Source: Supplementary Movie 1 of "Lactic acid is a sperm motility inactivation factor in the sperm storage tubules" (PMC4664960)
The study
The authors work on Japanese quail (Coturnix japonica). Female birds store sperm in small tubules at the utero-vaginal junction (UVJ) of the oviduct. The authors make extracts of this tissue, separate them into fractions and test the effect of each on sperm movement in vitro.

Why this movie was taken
It belongs to the first fractionation step. UVJ extract was passed through an ultrafiltration membrane (10 kDa cutoff), and the flow-through (small molecules) was added to ejaculated quail sperm. A separate movie shows sperm in Hank's balanced salt solution without the fraction. This is a single greyscale panel with no fluorescent marker described; the type of microscope contrast is not stated. It was recorded with a high-speed camera at 200 frames per second. The file has 152 frames, but whether each is one camera frame is not stated, so the real duration is unsure. The paper says sperm were incubated at 39 °C in all experiments. No clock or scale bar is visible in the frames supplied.

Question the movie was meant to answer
How do the sperm move, if at all, in the presence of the flow-through fraction?

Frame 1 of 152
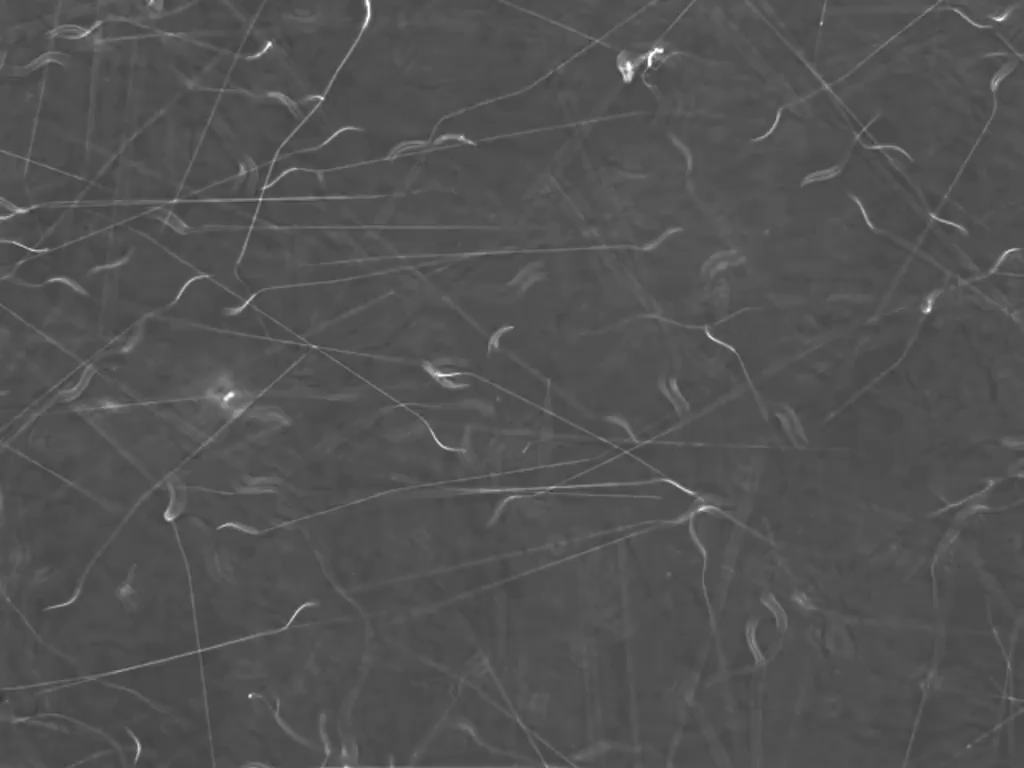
These are ejaculated quail sperm, each built from a slender, slightly wavy head and a very long flagellum, whose mitochondrial sheath in quail extends far along the tail. In motile sperm, dynein motors slide axonemal microtubules using ATP, and regulated sliding becomes bending waves that push the cell forward. Dynein activity depends on intracellular pH, calcium and ATP supply, so small molecules could switch swimming on or off. Female quail store living sperm in tubules at the utero-vaginal junction, and keeping them quiescent there could save energy. The experiment asks whether tissue molecules small enough to pass a 10 kDa filter change motility.

Sperm lie at many orientations and depths, with short, thicker curved heads leading into thin tails. Many flagella run nearly straight over many head lengths, and the gentle curves elsewhere do not form an obvious repeating wave. That posture fits flagella that are not beating, but a single frame cannot establish it, nor distinguish quiescence from death or sticking to the glass. The doubled outlines of several heads probably reflect defocus, so I would not read them as movement. The test is whether bends travel along these tails and heads change position in later frames.

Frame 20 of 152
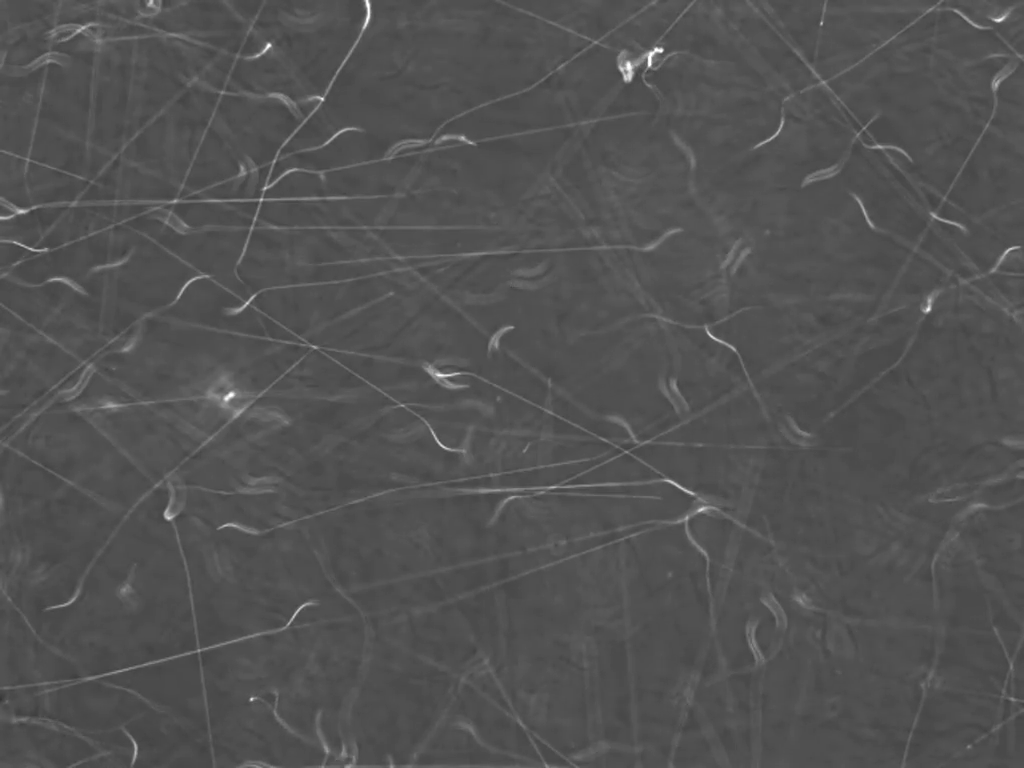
Most sperm hold their posture while a minority keep beating, so the population is largely, but not completely, immotile. The long straight flagella and most heads keep their shape and place, and no bend travels along them. If each file frame is one camera frame, this interval lasts about 0.1 s, long enough for typical sperm to complete at least one beat.

A few slightly defocused cells behave differently. One head swings out, back and out again beside a still neighbour, two others rock and change tilt, and a flagellum near the edge opens into a loop. Reversing, cell-specific motion points to dynein-driven bending rather than drift. Those axonemes must still have some ATP, yet the cells make little headway, perhaps because they are tethered or beating weakly. The still cells could be reversibly inhibited, dead or stuck; their unchanged doubled outlines support defocus. Linking their stillness to the fraction requires the saline control.

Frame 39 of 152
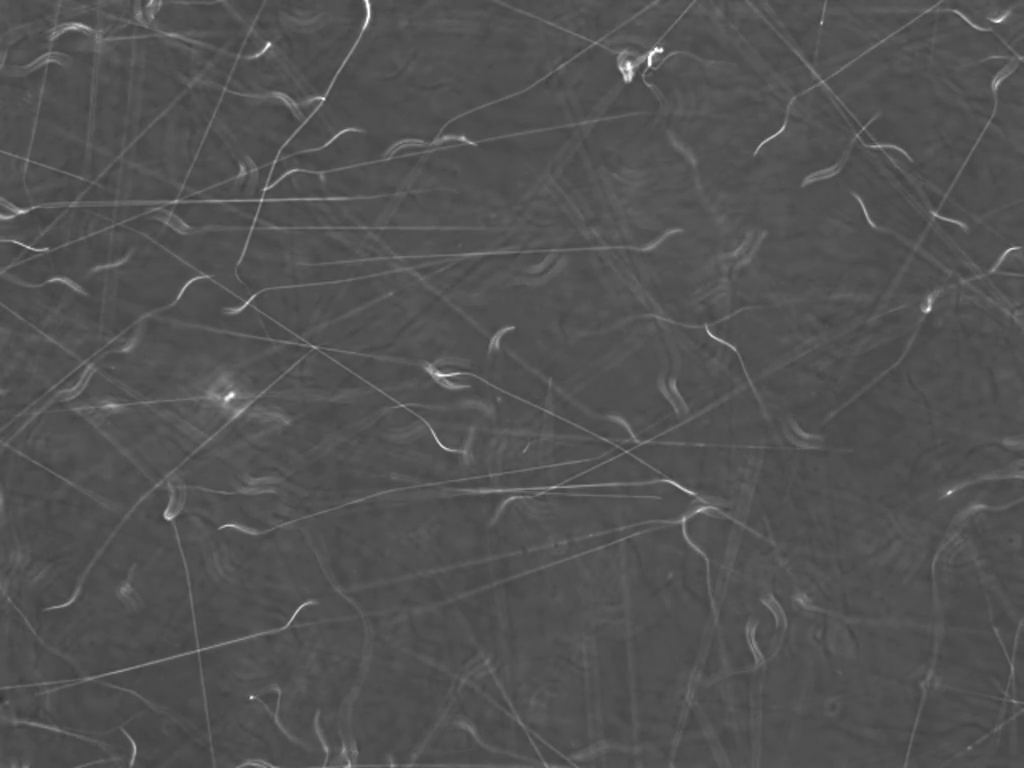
The active minority is beating rhythmically, so their dynein regulation and ATP supply still support repeated flagellar cycles. Beside the still central sperm, one head flattens its tilt, steepens, then flattens again, taking about 16 file frames to regain a posture. A fainter active head needs about the same, while the one facing a still neighbour needs only 11 to 12. If these are camera frames, that is roughly 12 to 18 beats per second, with each axoneme setting its own pace. All three edge forward by about a fifth to a third of a head length, so a little of their bending becomes progression. Weak waves, drag near the glass or partial attachment could each keep the gain small. Near the edge, the looped flagellum closes into a single arc with a sharp bright end, probably as it bends through the focal plane.

Most other sperm keep their heads in place and their flagella straight through the same cycles. This makes a brief pause between beats unlikely for them, but quiescence, death and adhesion remain possible. The fraction, if active, has not stopped every axoneme.

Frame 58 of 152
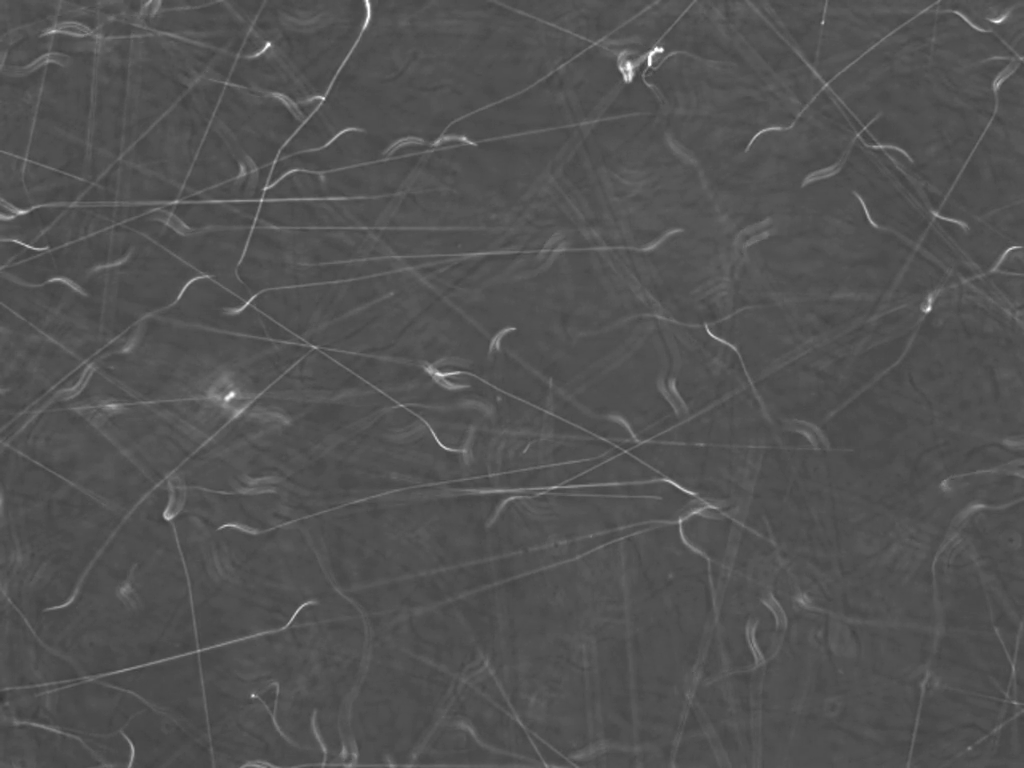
The beating minority keeps cycling, so its axonemes are still running full dynein switching, in which sliding alternates between opposite sides to bend the flagellum one way and then back. The head among the straight tails now repeats its posture after about 13 file frames, quicker than the 16 of its last cycle, and the one facing a still neighbour takes 12 to 13. Their rates therefore vary from beat to beat, and a brief match between them does not mean they share a rhythm. Both gain a small step per cycle, and the fainter head gains most, about a third of a head length in a cycle of about 15 frames. Small gains repeated on each beat look like slow swimming, which argues against firm tethering.

One sharply focused head flexes differently, ending flatter and more arched without clearly returning, while the tail just behind its neck also changes angle. This could be a slow axonemal bend, or a partly stuck tail pulling on the head.

Most other flagella and heads stay fixed, including those beside beating cells. Motility is therefore divided between cells rather than uniformly slowed, perhaps because sperm differ in sensitivity to the fraction or in viability.

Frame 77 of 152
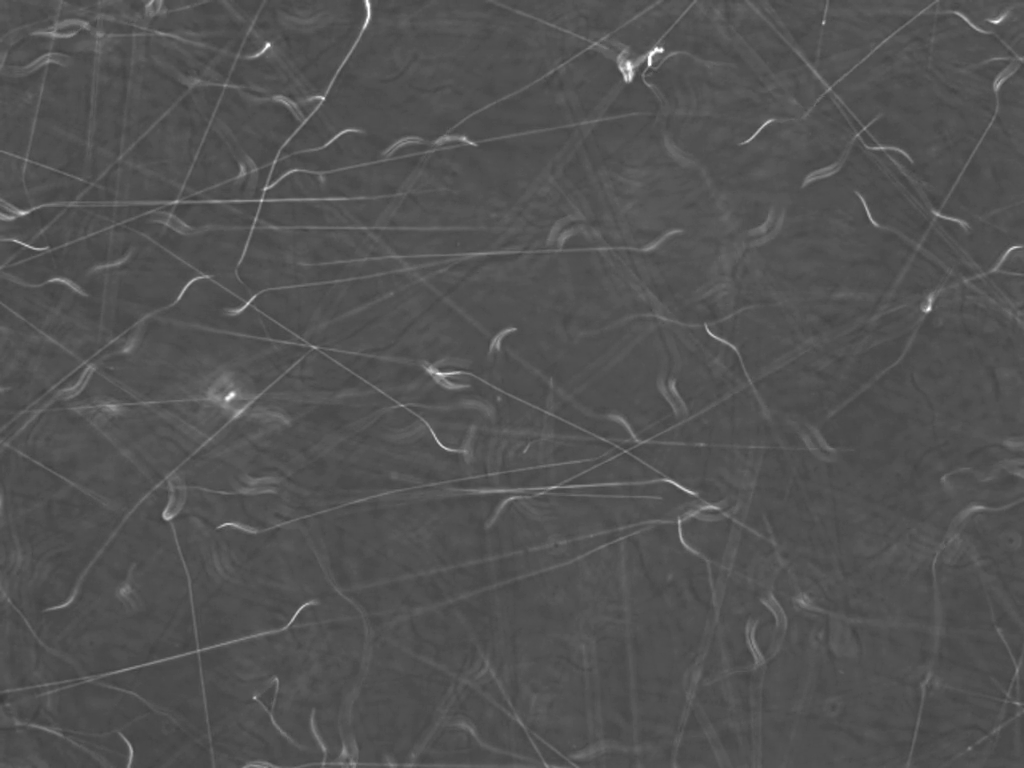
The active sperm are still cycling and creeping forward, and one cell shows that an axoneme can bend slowly as well. The two fast heads steepen, flatten and steepen again in about 13 to 14 file frames, and the fainter head regains its hook after about 15. All three sit slightly farther forward after a full cycle, so thrust is reaching the fluid, though weakly. The flagellum near the edge keeps changing curvature, but its bright end goes out for much of the interval and returns only as brief flashes. Those flashes probably mark moments when it crosses the focal plane and do not time its beat.

The sharply focused head noted earlier now turns the other way: its arch relaxes into a shallow S over most of the interval, far more slowly than its neighbours. Meanwhile the sharp bend behind its neck shifts outward along the base of the visible tail. That fits a slow active bend travelling away from the head, and makes a one-way pull or simple recoil less likely.

Most sperm remain fixed, with none visibly restarting or any beating cell stopping. The interval is too short to test slower recovery or inhibition.

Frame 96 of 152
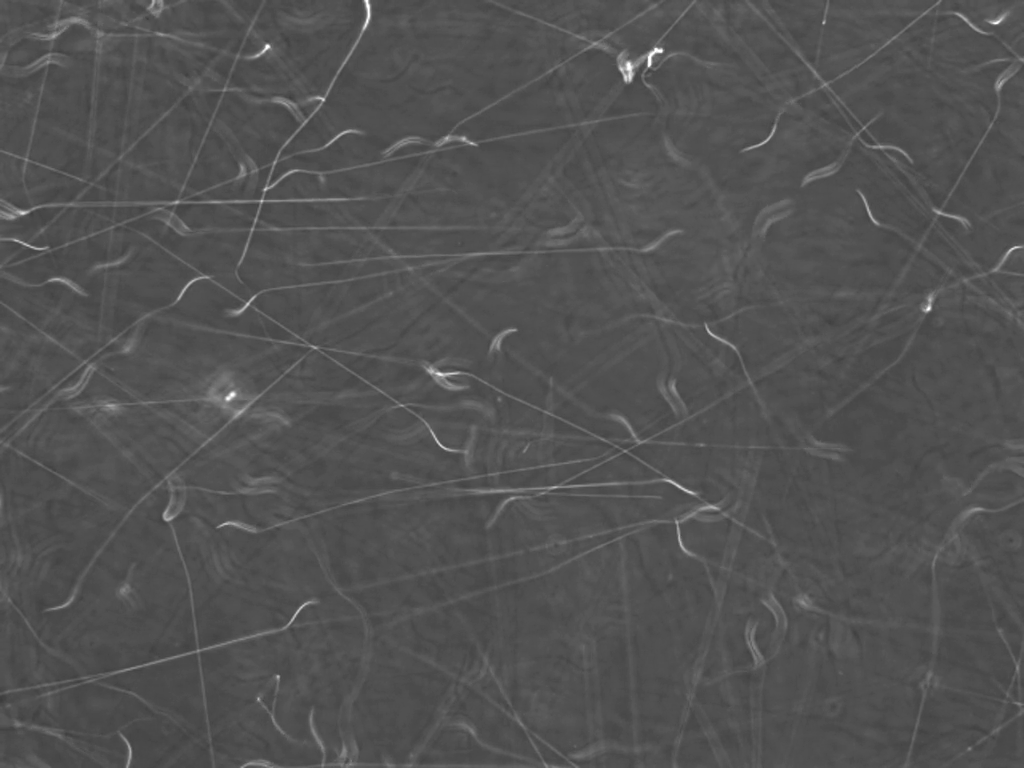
The slowly flexing sperm now curves the opposite way, so its axoneme is probably running a slow active cycle. Its sharply focused head goes gradually from the shallow S to an arch of opposite curvature from the one it held 38 file frames earlier, with the tail base steeper. Reversal past the midpoint weakens elastic recoil as an explanation, because recoil would settle instead of bending on. Arch to opposite arch is only half a cycle, so a full one would take about 75 frames if both halves are equal, five to six times as long as a fast cell's. Fewer active dyneins, less ATP or drag on the tail could each slow it this way, so activity is not strictly all-or-none.

The fast cells keep beating with some scatter: one head repeats its posture after 12 to 13 file frames, the other after about 15. Both are again slightly farther forward after each cycle. The fainter head breaks its earlier pace, staying hooked for most of the interval before it flattens, so an axoneme can also pause within its cycle. Most other sperm stay still, with no clear switch in either direction.

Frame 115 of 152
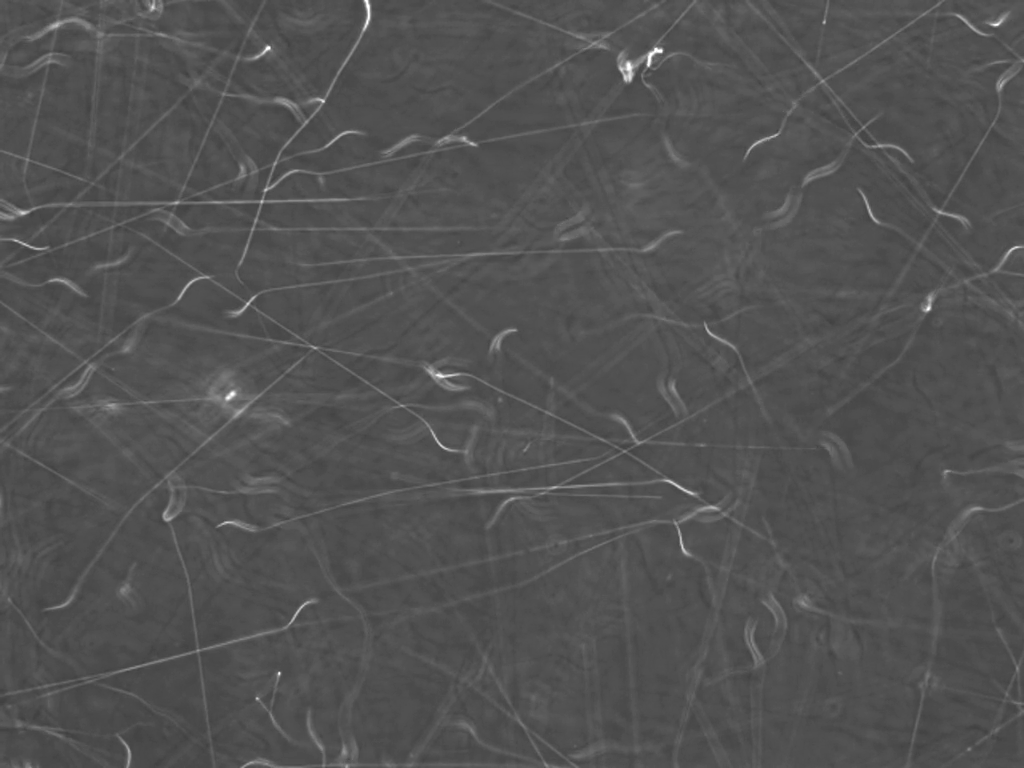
The active sperm are not all running at one speed, so axonemes in the same fluid are cycling at different rates. Two rocking heads match their own postures about 13 to 14 file frames apart, each sitting marginally farther forward; one now nearly touches the still neighbour ahead of it. The fainter head behind it lags: it steepens, stays hooked while they complete a cycle, and flattens only after about 19 frames. Lower ATP, fewer active dyneins or greater drag could each slow it.

The sharply focused slow cell passes from its upward curve through an S and starts to arch the other way, with a sharp bend at the neck. It has thereby regained roughly the posture it held about 75 frames earlier, which supports a slow repeating cycle of near that length. The shape change need not be bending alone, because the head contains no axoneme. Rolling of its naturally curved head by a beating or twisting tail may contribute.

Most other sperm stay fixed, without visible recovery. Graded activity fits partial inhibition, but equally pre-existing differences in viability or attachment.

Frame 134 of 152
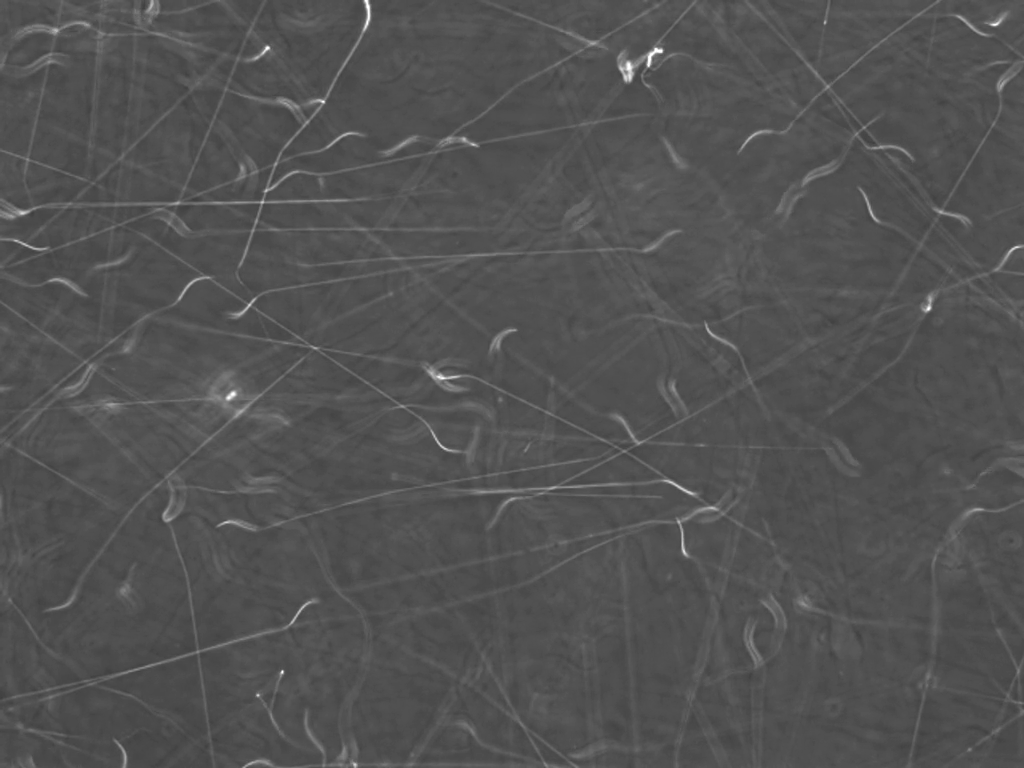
The active sperm keep no shared rhythm, so each flagellum seems to set its own rate. The rocking head at the still neighbour repeats its steepening and hooking after about 14 file frames, a little longer than its earliest cycles of 11 to 12. The one among the straight tails takes about 15, which lies inside the 13 to 17 it has shown all along, so it is not slowing. The fainter head repeats its lag, hooking again after about 20 frames where it first needed 16. Drag, from contact with glass or another tail, or a small fall in ATP supply could lengthen these cycles; gradual inhibition would need a continuing trend.

Another head, which had been beating alongside a still sperm with a cycle of about 25 frames, has now slid most of its length clear of it. A long cycle can thus still drive a cell forward.

The sharply focused slow cell's head changes steadily from a shallow S to a rounded arch while its tail base swings to a shallower angle. That coupling fits a slowly moving tail turning or rolling the head. Most other sperm remain fixed, with no clear restart or full stop.

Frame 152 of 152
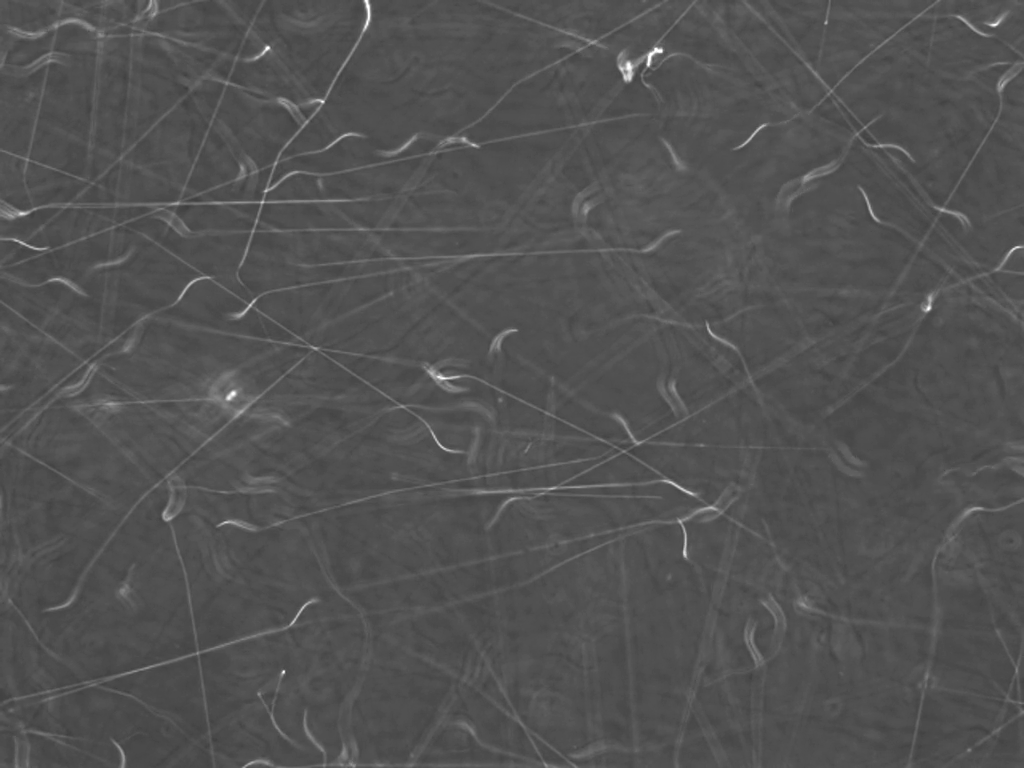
The beating minority is still active in the last frame, and none of its axonemes has stopped. The rocking head among the straight tails completes a cycle in about 15 to 16 frames, within the scatter it showed from the start. The head beside the still neighbour takes about 14, now for a second cycle, and the fainter head again about 20. These two run slightly longer cycles than at first, by roughly a fifth to a quarter, while still gaining ground. The slow cell's arch relaxes steadily back to a shallow S, repeating the change it made about 75 frames earlier, so its slow cycle has now recurred. It has crept forward only about a tenth of a head length over that cycle.

Falling ATP, greater drag or gradual dynein inhibition, perhaps by a small acid lowering internal pH, could lengthen a cycle this way, but so small a change in two cells cannot choose between them.

Most sperm remained still throughout, and none visibly restarted. In this fraction, motility is thus rare and only slowly progressive. Comparison with saline would test whether the fraction is responsible, and washing it out would separate reversible quiescence from death.

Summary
A quail sperm swims when dynein motors, fuelled by ATP, slide axonemal microtubules and throw the long flagellum into repeated bends. In the flow-through fraction, most sperm are not doing this. From frame 1 to 152 (about 0.76 s if each file frame is one camera frame), their flagella stay nearly straight and their heads hold position. Only about one in five of the sampled heads and tail segments clearly changes.

A minority keeps beating, each cell at its own rate. One fast head repeats its posture every 13–17 frames throughout (about 14 per second). A second lengthens slightly from 11–12 to about 14 frames, and a third from about 16 to 20, with one longer pause between. A fourth takes about 25 frames. One sharply focused cell takes about 75 frames, five to six times longer than a fast cell, and its head hardly advances.

The three most active heads gain a little ground on nearly every beat, about one and a half to two head lengths in all. Two travel almost parallel and the third takes a very different direction, past neighbours that hold still, so this is slow swimming rather than flow. The fourth slides most of a head length past a still sperm. No sperm clearly restarts or stops. A few other cells turn or unfold slowly without an obvious beat.

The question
Most sperm do not move in the presence of the fraction; a few beat, and at least four of them creep forward. The movie answers this descriptive question clearly for the field and interval filmed. Frames 1, 39, 77, 115 and 152 show both the fixed majority and the stepwise advance of the swimmers, while the intermediate frames show the beat cycles.

The movie alone cannot show that the fraction caused the stillness, because it has no saline control or earlier view of these cells. The paper's separate saline movie supplies the contrast: there, more than nine in ten sampled outlines change, many flagella are thrown into curves and many heads swim. That supports suppression by the fraction, if the samples were otherwise handled alike. Neither movie separates reversible quiescence from death or adhesion to glass.

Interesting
First, the still flagella are mostly straight, which might suggest that dynein is switched off. Shape alone is weak evidence: in other sperm, chemically inhibited tails had inactive dyneins bound to microtubules both in straight stretches and where the tail was passively bent (PMC6249098). Acidification of the cytoplasm by lactic acid has been linked to quiescence in quail sperm (PMC10709635), so a small acid is a plausible candidate, but nothing here reports pH. Viability dye, ATP and pH measurement, and washout would test it.

Second, activity varies between cells sharing the same fluid, from still to slow to fast. I am confident of the variation but not its cause: differing sensitivity, energy reserve or attachment. A dose series following individual cells before and after addition, with intracellular pH and calcium imaging, would distinguish these.

Third, active heads alternate between hooked and flatter outlines as they advance. The head has no axoneme, so a naturally curved head may be rolling as a three-dimensional beat drives it. Confidence is moderate, because planar tilting through focus could look similar. High-speed multi-plane or holographic imaging would resolve it.

